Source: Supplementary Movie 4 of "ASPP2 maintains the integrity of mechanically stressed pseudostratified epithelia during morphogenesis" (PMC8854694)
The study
The authors use mouse embryos carrying mutations in ASPP2, a protein found at apical cell junctions that binds the phosphatase PP1, and examine what it does in early embryonic tissues. The RAKA mutation changes ASPP2 so that it cannot associate with PP1.

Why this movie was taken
It looks at mesoderm cells outside the embryo. Mesodermal tissue was dissected from E7.5 embryos, separated from visceral endoderm and epiblast, and cultured on fibronectin-coated chamber slides. Left panel: wild type explant; right panel: ASPP2 RAKA/RAKA explant (labels in yellow). Both carry LifeAct-GFP, which marks F-actin; the frames appear in inverted grey, so darker should mean more signal. Confocal imaging, nine z-sections 1 µm apart, every 5 min for 5 h according to the methods (60 frames). How the z-sections were combined is not stated. No clock or scale bar is visible in the frames supplied.

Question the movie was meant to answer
How do mesoderm cells from explants of each genotype behave over time, and do their speed, directionality and distance travelled differ or not?

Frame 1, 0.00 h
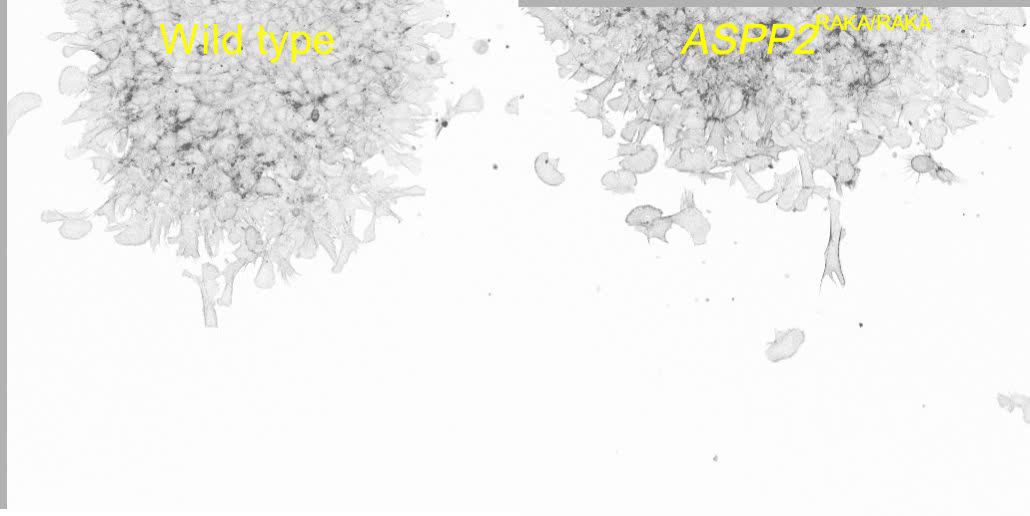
Mesoderm forms at the primitive streak, where epiblast cells lose their epithelial organisation, detach and crawl away. Here that migratory tissue has been isolated from E7.5 embryos and given fibronectin, a matrix that mesoderm cells grip through integrins. Crawling of this kind generally relies on branched actin pushing a lamellipodium forward while myosin contraction pulls in the rear, and LifeAct-GFP reports the F-actin involved. ASPP2 is best known at apical junctions of epithelia, where it recruits PP1. The comparison therefore asks whether mesoderm cells need that partnership to move once they are free of the epiblast and visceral endoderm.

Both explants have already attached and begun to spread. Their crowded interiors carry the densest F-actin, probably from overlapping cells and contacts, while marginal cells flatten outward into thin, fan-shaped or elongated forms. In the mutant, a detached crescent-shaped cell has the broad convex edge and concave rear typical of a polarised crawling cell, and neighbours nearby remain joined by a narrow bridge, with spiky, actin-containing extensions. RAKA cells can thus adhere, spread and polarise. More loose cells surround the mutant, but one starting frame cannot separate faster dispersal from differences in dissection, plating or framing, and speed and directionality are still unknown.

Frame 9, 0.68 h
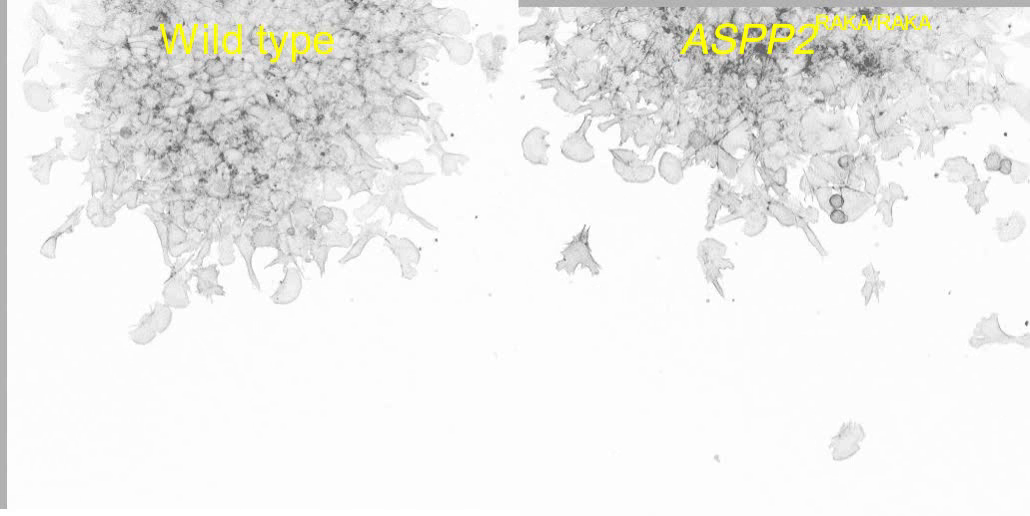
Both genotypes are now shedding cells that crawl persistently. The wild type sends out a fan-shaped cell, and the detached mutant fan ahead of its explant keeps its broad front as it advances. Over the same interval the two cover similar ground, so a polarised, lamellipodium-led fan appears able to keep going without ASPP2-PP1 binding, although one cell each is not a measurement.

Not every mutant cell travels well. The two joined by a bridge separate early; one goes back to touch the explant margin and leaves again, while the other advances slowly as it reshapes its protrusions, probably because competing fronts pull it in different directions.

Proliferation also affects movement. A long mutant cell at the margin withdraws its protrusions, apparently becomes an F-actin-rich sphere with spiky retraction fibres, then gives a round pair: mitotic rounding and division. Other rounded cells nearby also become pairs. Such cells pause to divide, so their tracks could lower average speed without a crawling defect.

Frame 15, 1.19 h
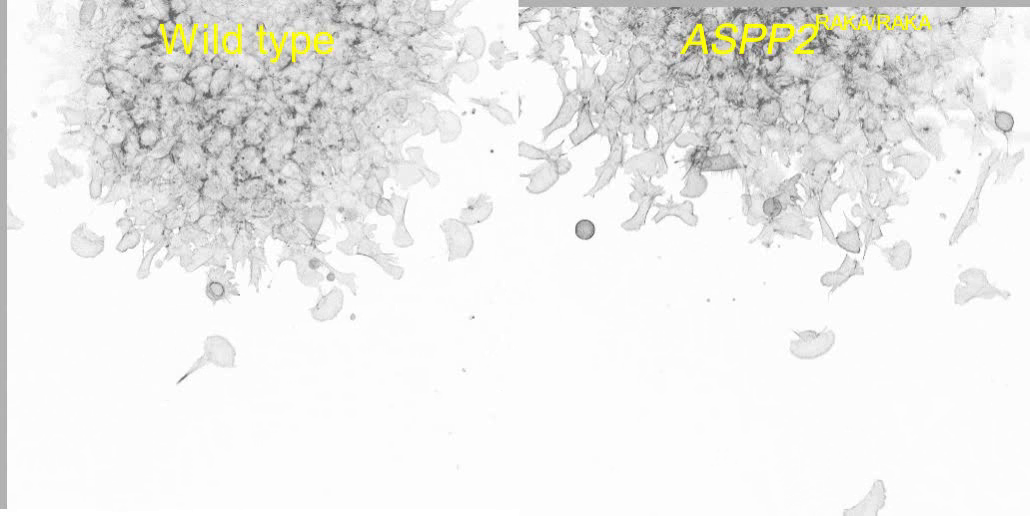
Cells of both genotypes keep switching between persistent crawling and reorganising their polarity. In the mutant, a cell leaves the margin and becomes a crescent with a broad front and tapering rear, advancing steadily, while the original lead fan crawls out of view. A wild-type crescent likewise moves outward beside its explant.

The leading wild-type cell shows how direction is lost: its single front splits into two lobes that pull apart until a thin bridge joins them. One lobe then collapses into an F-actin-rich tail and the cell follows the other, turning away from its outward course. It never rounded up, so this is probably competition between lamellipodia, not cytokinesis. Unstable polarity is therefore not peculiar to RAKA cells.

A spiky, isolated mutant cell contracts within about 10 minutes into a sphere and stays put, still undivided. A wild-type cell near the margin also appears to round up amid spiky fibres. Both are probably entering mitosis, although detachment or death remains possible until they divide or respread.

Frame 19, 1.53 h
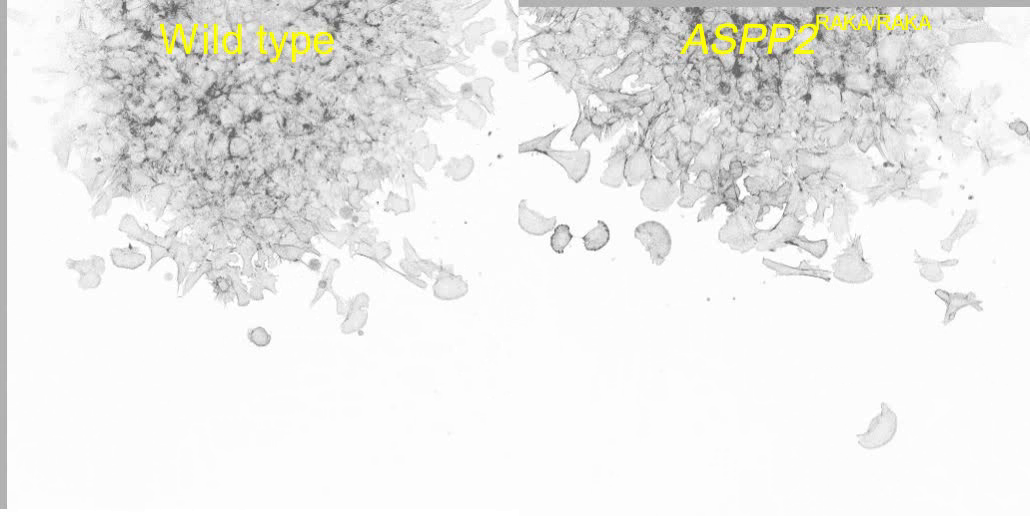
Mesoderm cells here keep proliferating as they disperse, and both isolated spheres settle as mitosis. The mutant one cleaves into two equal F-actin-rich daughters by 1.36 h, about 5 minutes later they are ruffling, and by 1.53 h they spread apart on a thin bridge, probably the midbody link, with broad margins facing away from each other. RAKA cells can therefore complete cytokinesis, grip fibronectin again and restart protrusion within about 10 minutes. The spiky wild-type sphere near the margin gives way to a round pair at 1.27 h, each body about four fifths of its diameter, as expected when one cell's volume is shared by two daughters. A second rounded mutant cell at the margin also appears to become a pair.

Beside the mutant daughters, a cell leaves the margin, loses its tail and becomes a crescent, while the leading crescent moves on, curving gradually. The wild-type leader instead absorbs its tail, is approached or touched by marginal cells, then contracts within about 5 minutes into a small, F-actin-rich body that stays nearly in place. Mitotic entry is likely, though contact-triggered collapse is possible. Its halt again shows that distance travelled depends on more than crawling ability.

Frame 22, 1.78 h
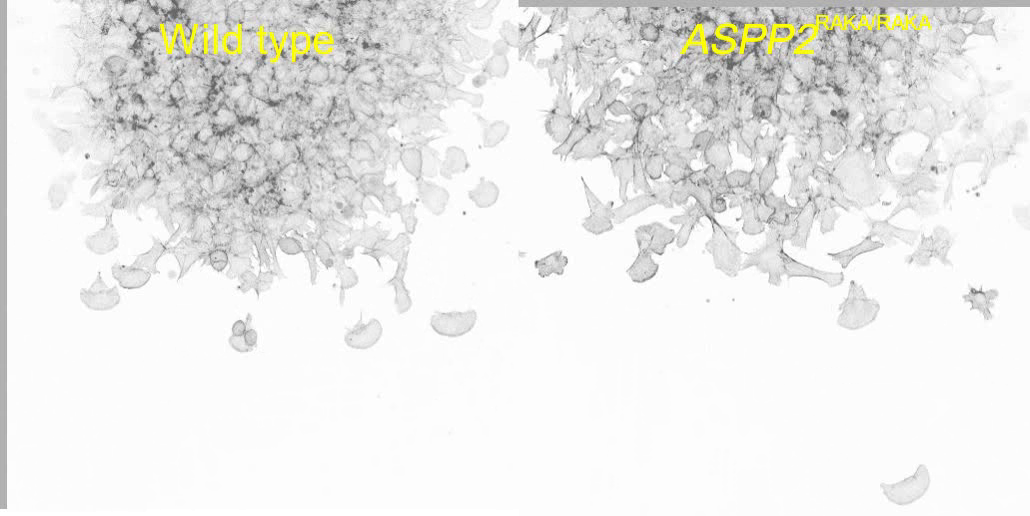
Contact with neighbours is now redirecting crawling cells. In the mutant, the crescent beside the new daughters swings its front back toward the explant and meets the margin by 1.61 h. The nearer daughter, its bridge to its sister no longer visible, then collides with it, after which the crescent's single front breaks into lobes while the daughter fans outward. This resembles contact inhibition of locomotion, in which touch suppresses protrusion locally and favours a front elsewhere, but one collision is only suggestive, and inside mouse embryos most colliding mesoderm pairs were reported to stay in contact instead (PMC6450669). The leading RAKA crescent, touching nothing, also turns and heads outward, so cells can steer without contact too.

The wild-type sphere stays round until 1.69 h, then two smaller round bodies appear as a marginal cell reaches it, supporting mitosis over contact-triggered collapse, though overlap with that neighbour obscures the pair. Other wild-type cells become outward-moving crescents, one after losing a long tail. Gaps widen within the mutant margin, but initial density could explain this.

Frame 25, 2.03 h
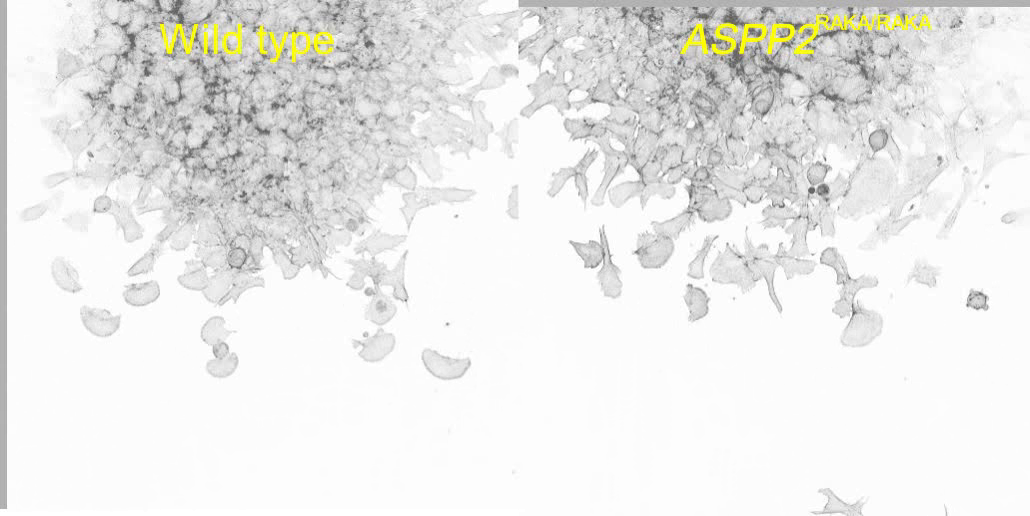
Mesoderm cells of both genotypes lose and rebuild their direction through encounters and probably division. In the mutant, the colliding pair separates by 1.86 h: the daughter briefly becomes compact, then regains a broad margin and veers along the explant, while the former crescent apparently rejoins the margin and fans out again. Separation followed by repolarisation strengthens the case for contact inhibition of locomotion. The other daughter turns back toward a long-tailed neighbour. At the field's edge, the leading RAKA crescent loses its smooth front as another cell comes close, though cropping hides the outcome.

The wild-type round pair gives way to two fans facing away from each other, with a compact body between them. These may be respreading daughters, but the neighbour already there could be one. Nearby wild-type crescents keep advancing, the outermost fastest.

Elsewhere, an isolated mutant cell draws in its spikes and rounds up within about 15 minutes without advancing, probably entering mitosis. Unequal pausing and crowding still prevent any judgement on speed.

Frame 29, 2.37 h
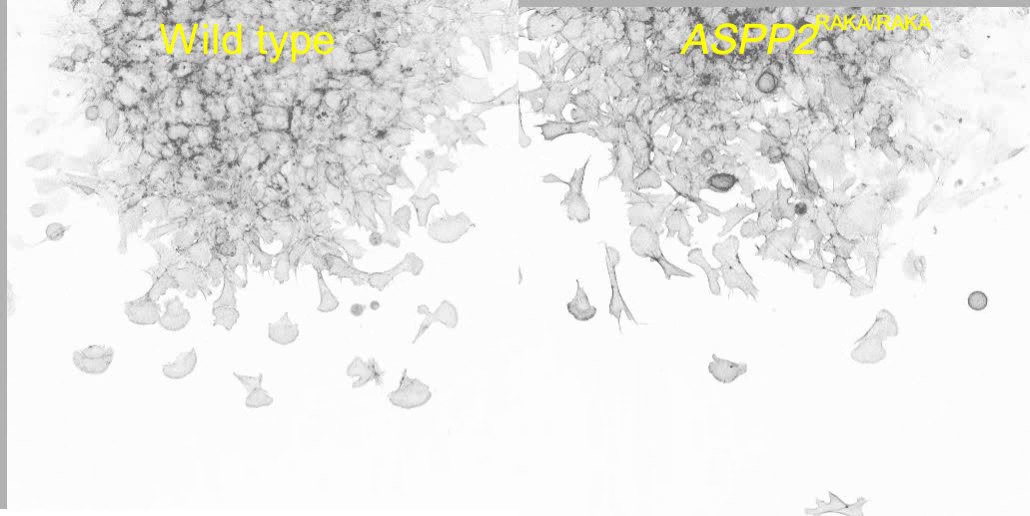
Mesoderm cells of both genotypes meet, let go and set out in new directions. In the wild type, the outermost crescent loses its smooth front and meets neighbouring cells by 2.20 h. Three broad margins then face away from one another, with the cells joined centrally by narrow strands, and by 2.37 h they have separated, one left small and ragged. Opposing traction probably pulled the contact apart, as in contact inhibition of locomotion, so the behaviour suspected in RAKA cells is also wild type.

In the mutant, a cell beside the margin touches a neighbour, stretches outward, comes free by 2.29 h and within about 5 minutes becomes a crescent. The wandering daughter also parts from its long-tailed neighbour and faces outward. Another RAKA crescent gains little ground before narrowing into two lobes.

The isolated mutant cell is now a smooth, undivided sphere, and a marginal one condenses into an F-actin-rich oval; both probably are in or entering mitosis. No speed difference is established.

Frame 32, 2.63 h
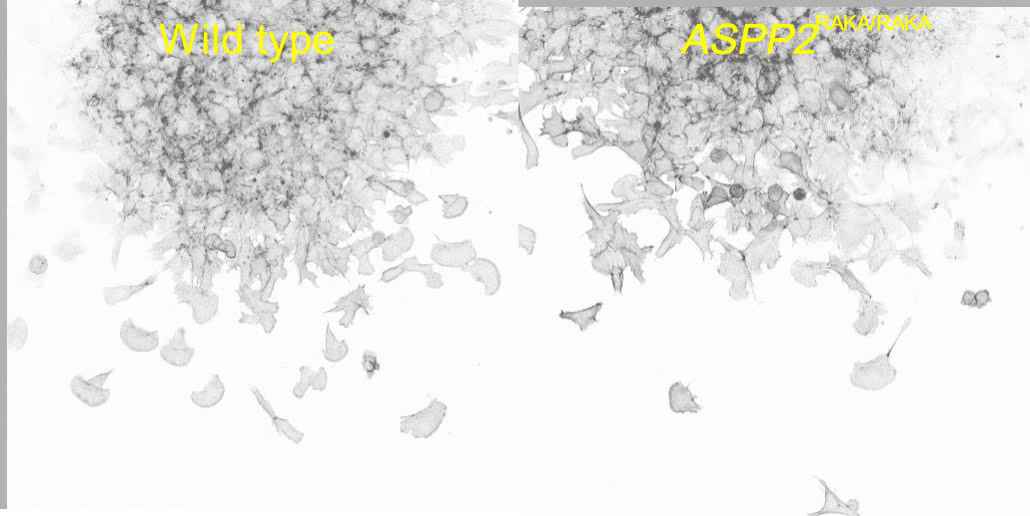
A stretched RAKA cell resolves its competing fronts. The isolated two-lobed mutant cell keeps both lobes at 2.46 h, then the outer one broadens into a fan while the other end, by 2.54 h, has thinned into a long tail and the cell advances outward. The wild-type leader settled the same contest earlier, so choosing one front probably does not need ASPP2-PP1 binding.

The isolated mutant sphere proves mitotic: it elongates and cleaves at about 2.54 h, and its daughters are ruffling by 2.63 h. The marginal oval first rounds up, then apparently yields a round cell beside one already spreading.

Polarity is also lost in both genotypes. A RAKA crescent near the margin becomes spiky, then triangular, gaining little ground, while two of its neighbours collide and ruffle. The ragged wild-type cell contracts into a small, lobed, F-actin-rich body, which could be mitotic entry or death. Several wild-type crescents keep advancing outward, some reshaping on the way, but dispersal still cannot be ranked by genotype.

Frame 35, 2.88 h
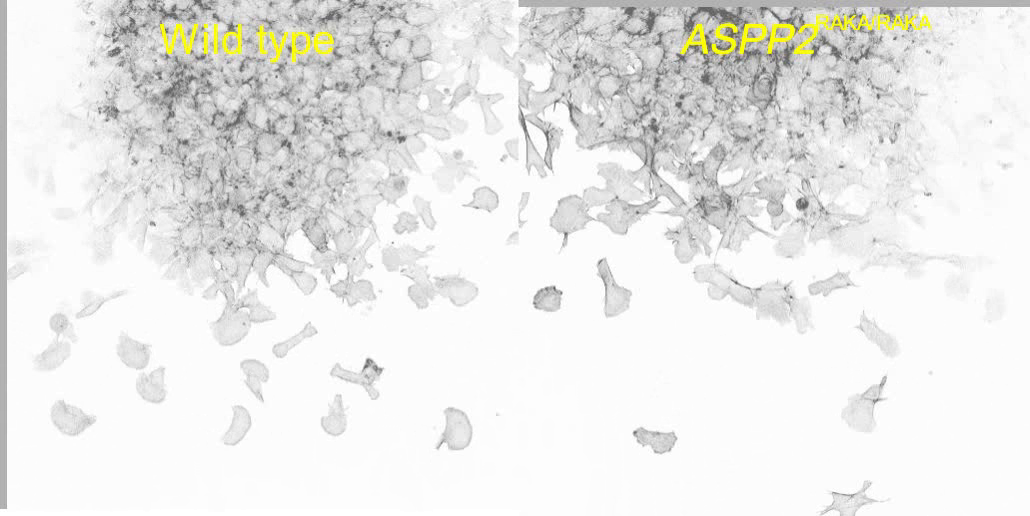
RAKA cells disperse from a shared contact, the response already seen in wild type. The marginal cluster becomes a rosette by 2.71 h, with broad margins facing away from one another and F-actin-rich strands meeting at its centre; by 2.80 h it has broken apart. One member then pushes a broad front outward, trailing a thick tail toward the explant. This is compatible with contact inhibition of locomotion without ASPP2-PP1 binding, although opposed traction alone could also tear such contacts. The nearby triangular cell contracts after a close encounter into a compact, ruffled form, which could be repolarisation or early mitosis.

The tailed RAKA fan keeps advancing as its tail shortens, probably through myosin contraction and release of rear adhesions. The isolated mutant daughters flatten within about 5 minutes and move apart; they look pale partly because flat cells on that outer side of the explant are now out of focus, so their protrusions cannot be judged.

A stretched wild-type cell reverses: its outward end narrows while the explant-facing end broadens. Several wild-type crescents still advance. The small F-actin-rich body remains compact as neighbours touch it, so its fate is unresolved.

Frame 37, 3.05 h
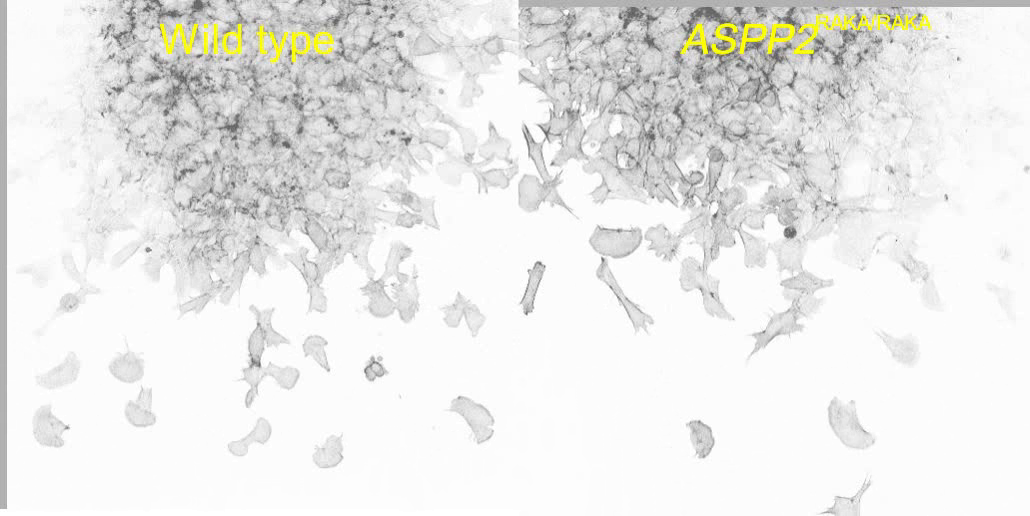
RAKA cells break shared contacts and rebuild single fronts. At 2.97 h a marginal cell is tethered to the explant by an F-actin-rich point; by 3.05 h it is free, a broad crescent with F-actin along its straight rear, where myosin probably contracts. A nearby chain of cells draws its links into taut strands, then separates into smaller groups. Farther out, the tailed fan absorbs its tail and becomes a crescent, as does a lobed cell.

Not every rear lets go: the former rosette member stretches into a long, thin form, probably because rear adhesions persist. The compact, ruffled cell elongates without dividing, favouring repolarisation over mitosis.

Wild-type cells also collide, joining in a chain with an F-actin-rich contact, and one crescent splits into two lobes. The small F-actin-rich body is now a stationary cluster of rounded lobes, making blebbing death more likely than mitosis, though unproven. Again, no genotype-specific behaviour stands out.

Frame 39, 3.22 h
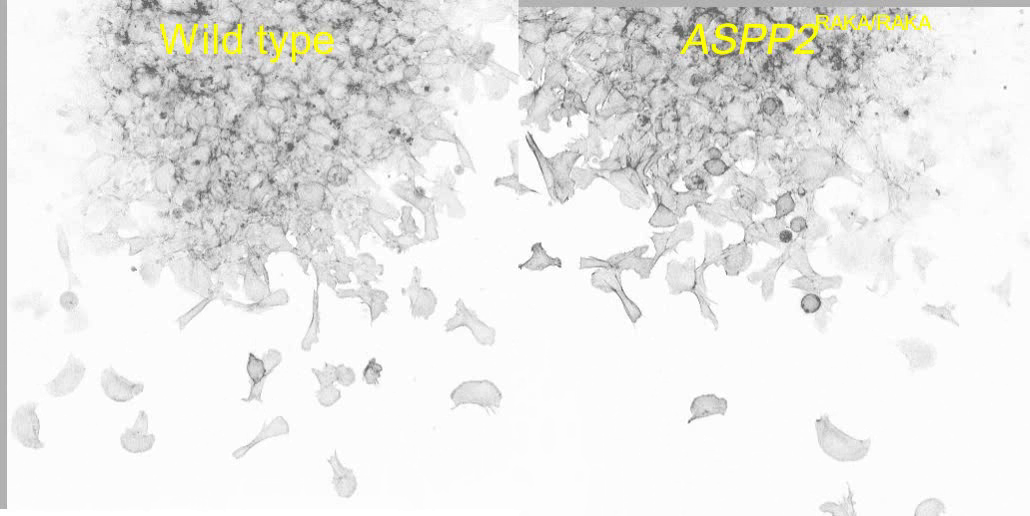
Mesoderm cells of both genotypes are now turning back as well as outward, so distance travelled from the explant no longer reflects how far they crawl. An outlying wild-type crescent re-forms its broad front toward the explant and advances that way, trailing retraction fibres, and a RAKA outlier does much the same after a brief angular phase. Neither touches a neighbour, so the turns are probably spontaneous front switching. A wild-type and a RAKA cell nearby keep moving outward.

Contact redirects others. The newly freed RAKA crescent meets the long, thin former rosette member by 3.14 h; by 3.22 h its smooth front has become stretched lobes, while the thin cell's contacted end has widened. The two-lobed wild-type cell resolves into one fan, facing the explant, and a tail.

A spiky RAKA cell contracts into a smooth, F-actin-rich sphere within about 10 minutes, probably entering mitosis. The wild-type blebbing cluster stays put and does not respread, further favouring death.

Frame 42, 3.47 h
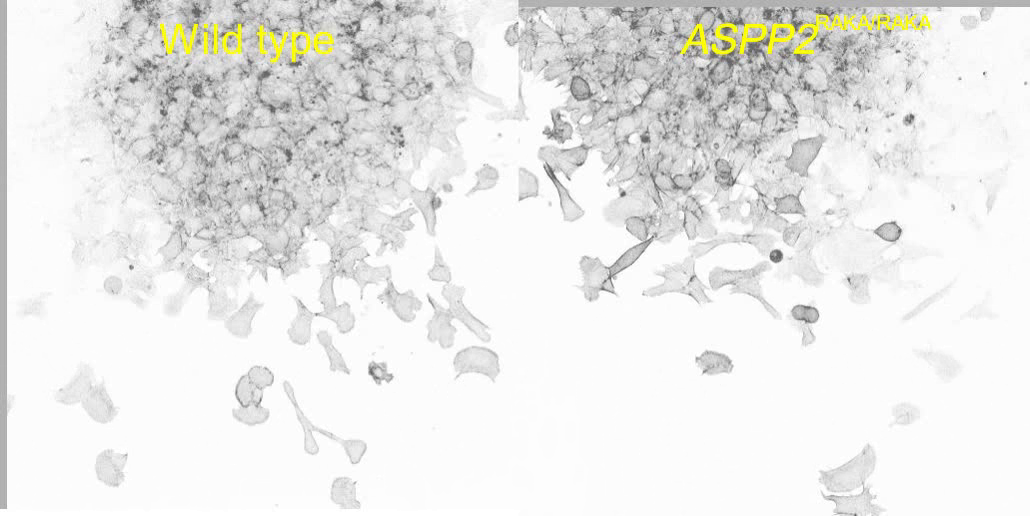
Cells under contact now build tension along their links while others finish dividing. In the mutant, the former rosette member and its partner form an F-actin-rich, ruffled contact at 3.31 h. By 3.47 h, one is drawn into a taut spindle stretching back to the explant while the other fans outward, still touching it. Opposing fronts probably load this contact, but it has not yet broken. In the wild type, cells that touch near the former two-lobed fan are pulled out into a thin, Y-shaped chain, so such stretching is not specific to RAKA.

The isolated RAKA sphere proves mitotic, cleaving into a round pair at 3.47 h. A smaller, dense mutant sphere stays undivided, perhaps dying. A wild-type F-actin-rich cell compacts, then broad margins appear on opposite sides; division or neighbour overlap could explain this.

The outliers that turned back keep advancing toward their explants in both genotypes, so these reversals persist, while the outward-moving RAKA crescent meets a spiky cell and its front becomes angular.

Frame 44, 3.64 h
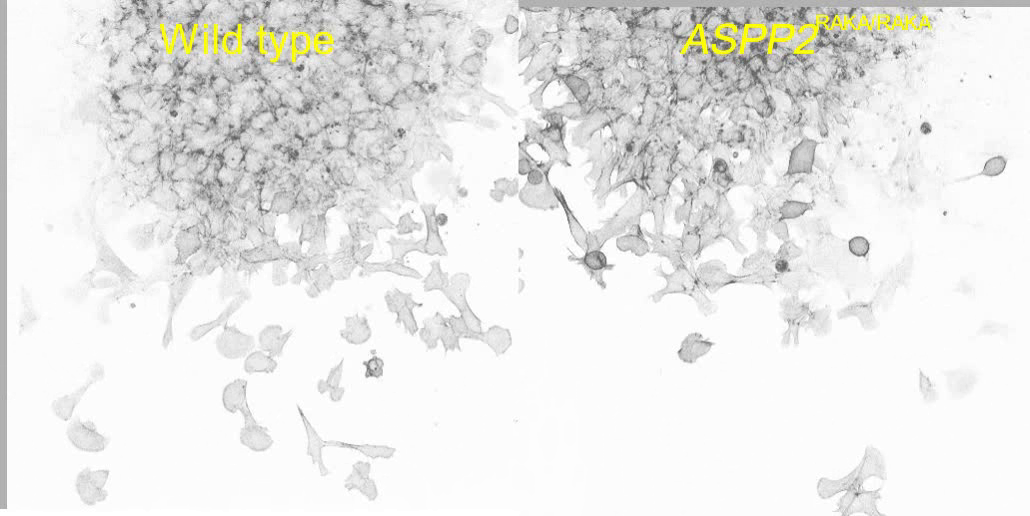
Mitosis and contact now interrupt crawling in the mutant. The taut RAKA spindle releases its explant-facing attachment and by 3.56 h appears as an F-actin-rich sphere beside its partner, whose processes splay to either side. It remains round at 3.64 h as another stretched cell reaches it. The spindle shape I attributed mainly to opposing fronts may therefore partly reflect retraction before mitosis, though recoil is also possible. Another RAKA cell withdraws its point into a sphere, also probably mitotic, while the earlier round pair flattens into spiky, spreading daughters within 10 minutes.

The returning wild-type crescent meets cells near its margin by 3.56 h and loses its smooth front, joining a chain. The inward-moving RAKA outlier instead turns ragged without contact. The wild-type cell that seemed to grow opposite margins resolves into three bodies, two still joined by a strand, so neighbour overlap contributed, although two could be daughters. The wild-type Y-shaped chain keeps its links as one arm thins and another lengthens. Neither genotype shows an obvious motility failure.

